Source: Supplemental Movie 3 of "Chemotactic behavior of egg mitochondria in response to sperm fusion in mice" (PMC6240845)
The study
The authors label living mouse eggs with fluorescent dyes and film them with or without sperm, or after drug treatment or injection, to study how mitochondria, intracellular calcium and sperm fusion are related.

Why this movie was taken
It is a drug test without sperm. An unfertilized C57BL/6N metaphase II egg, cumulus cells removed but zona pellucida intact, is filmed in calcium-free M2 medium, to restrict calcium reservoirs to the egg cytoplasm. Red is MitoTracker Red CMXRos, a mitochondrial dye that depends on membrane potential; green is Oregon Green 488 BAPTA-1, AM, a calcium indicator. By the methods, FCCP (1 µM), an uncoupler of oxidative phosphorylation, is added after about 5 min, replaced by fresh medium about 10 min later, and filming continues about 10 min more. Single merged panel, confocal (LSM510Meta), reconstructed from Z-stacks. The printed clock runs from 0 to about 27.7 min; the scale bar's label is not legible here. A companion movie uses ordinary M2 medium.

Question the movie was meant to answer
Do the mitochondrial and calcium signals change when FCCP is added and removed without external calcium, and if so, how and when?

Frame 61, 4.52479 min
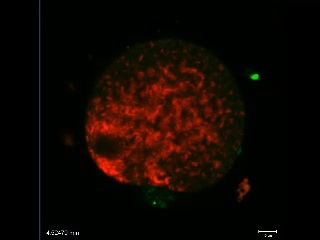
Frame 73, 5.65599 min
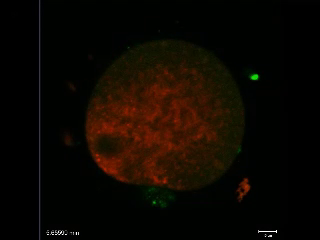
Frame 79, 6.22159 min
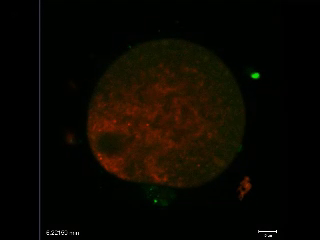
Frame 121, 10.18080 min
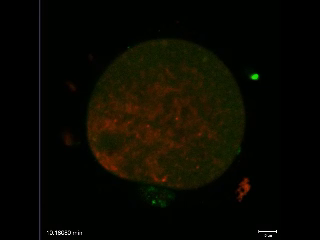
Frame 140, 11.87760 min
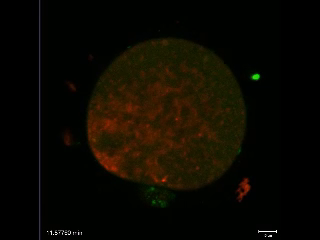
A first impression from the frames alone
Smooth, sustained rise in calcium indicator as MitoTracker is lost, without external calcium and without a wave. Seen: Oregon Green BAPTA-1 starts rising within the same 34 s sampling as MitoTracker loss, climbs evenly for several minutes and holds a plateau near 80% above baseline, with no spikes. It is clear where MitoTracker barely changed. Established: FCCP can release mitochondrial calcium, and falling ATP can slow ER and plasma membrane calcium pumps. Inference: internal stores supply the rise, and its slow approach to a plateau fits failing clearance as well as a single release. An alternative the notes did not consider is flavoprotein autofluorescence: FCCP oxidizes mitochondrial FAD, which also emits under blue excitation. The diffuse pattern argues against this as the sole cause. Cytosolic pH change or indicator leaving compartments could also add signal.

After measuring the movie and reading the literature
Uncoupling mitochondria raises egg calcium signal without outside calcium
When a drug that discharges mitochondria was added to one mouse egg in calcium-free medium, the calcium dye brightened smoothly over about three minutes throughout the egg and stayed bright, a result the source paper already plots and describes.

The calcium-dye rise is real in this one egg, and appears in both FCCP-treated eggs available. What cannot be tested comes first: no dye-free egg, ratiometric dye, pH probe, chelator or store-depletion experiment was filmed, so source and mechanism remain inference.

In mitochondria-poor parts of the unfertilised egg, green is flat for 4.5 min, then climbs smoothly by 60% over about three minutes and holds until washout. It starts within about one 34 s sample of MitoTracker loss. The spindle zone gains 79%, the cortex 63-71% and the raw whole egg 39%, so 'near 80%' describes one region. The bead and background do not brighten, excluding a change in microscope settings.

Mitochondria-rich areas gain less raw green. Removing a red-linked term measured before the drug makes gains nearly equal, 9.7 against 9.2 units, but this depends on the slope chosen. The pattern does not suit flavoprotein fluorescence, which should follow mitochondria. Bleed-through is contradicted at washout, where cortical red jumps and green falls. Escape of dye from organelles is less firmly excluded.

No spikes are seen, and all sectors reach half-maximum together. A fast wave would be missed at this sampling rate. Sperm-induced spikes are easily detected in Movie 1.

The most likely cause is a true rise in cytosolic calcium from mitochondrial release, failing pumps, or both. The medium is called calcium-free, and EGTA is mentioned only for sperm extract, so an internal source is likely but not proven. Recovery is weak, 21-36% of the gain, although the egg outline also changes at washout.

The egg in ordinary medium responds faster. I had taken this as a hint that influx speeds the rise, but its MitoTracker loss was also about twice as fast. With one egg each, drug arrival may explain much of the difference.

The source paper already reports the finding. Its text states that FCCP raised calcium and that calcium-free eggs behaved similarly, and Fig. 2C plots the same slow climb, plateau and incomplete recovery; Fig. 2B plots the companion. FCCP also raises calcium without external calcium in heart cells (PMC3857829), and ATP-starved mouse eggs fail to restore resting calcium (PMC7846092). The finding is sound but not new.

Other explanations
1. FAD autofluorescence as main cause, about 5%. Against: the gain is largest where mitochondria are sparse, and no reasonable slope makes it follow them strongly. A dye-free egg, the decisive test, was not filmed.
2. MitoTracker bleed-through or relief of quenching as main cause, under 5%. Against: spindle and cortex gain green with little red change, and at washout top-cortex red rises 26.5 to 34-36 while green falls 28.2 to about 26.
3. Indicator leaving organelles, about 10%. For: baseline green-red correlation. Against: no net loss in mitochondria-rich areas after red correction, but a slope cannot separate bleed-through from trapped dye.
4. pH effect, about 5%. FCCP acidifies cytosol (established knowledge), which would more likely lower the signal; not measured.
5. Focus, gain or display, under 3%. Bead, background and egg outline are steady at FCCP addition; display scaling is unknown, so percentages are not concentrations.

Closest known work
PMC6240845 (source; text passages and Figs 1-2 opened): same eggs, drug, dye and result. It is the nearest; nothing of the main finding is left as new.
PMC3857829 (passages opened): FCCP reversibly raised basal calcium in mouse heart cells without external calcium and after store depletion; ATP loss also weakened store refilling. Same effect, other cell type, better controls.
PMC7846092 (passages opened): ATP-starved mouse eggs generally fail to recover resting calcium after a transient; no FCCP match.
PMC10754276 (passages opened): FAD autofluorescence in fertilising mouse eggs; no uncoupler match.
PMC10741559 and PMC9782432 (searched inside, no FCCP/CCCP match).
PMC10455170 (abstract only): CCCP causes sustained calcium elevation in neurons.
Dumollard 2004 and 2008 seen only as citations.

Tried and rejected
Bleed-through, gain, focus and FAD as sole causes. A wave map showed no sector gradient but cannot exclude a fast wave. Polar body as negative control: drifts beforehand. My earlier statement that MitoTracker loss was equally abrupt in both eggs was wrong. The Movie 2 green half-times printed in a check are cut off by too short a window; a check values are used instead.

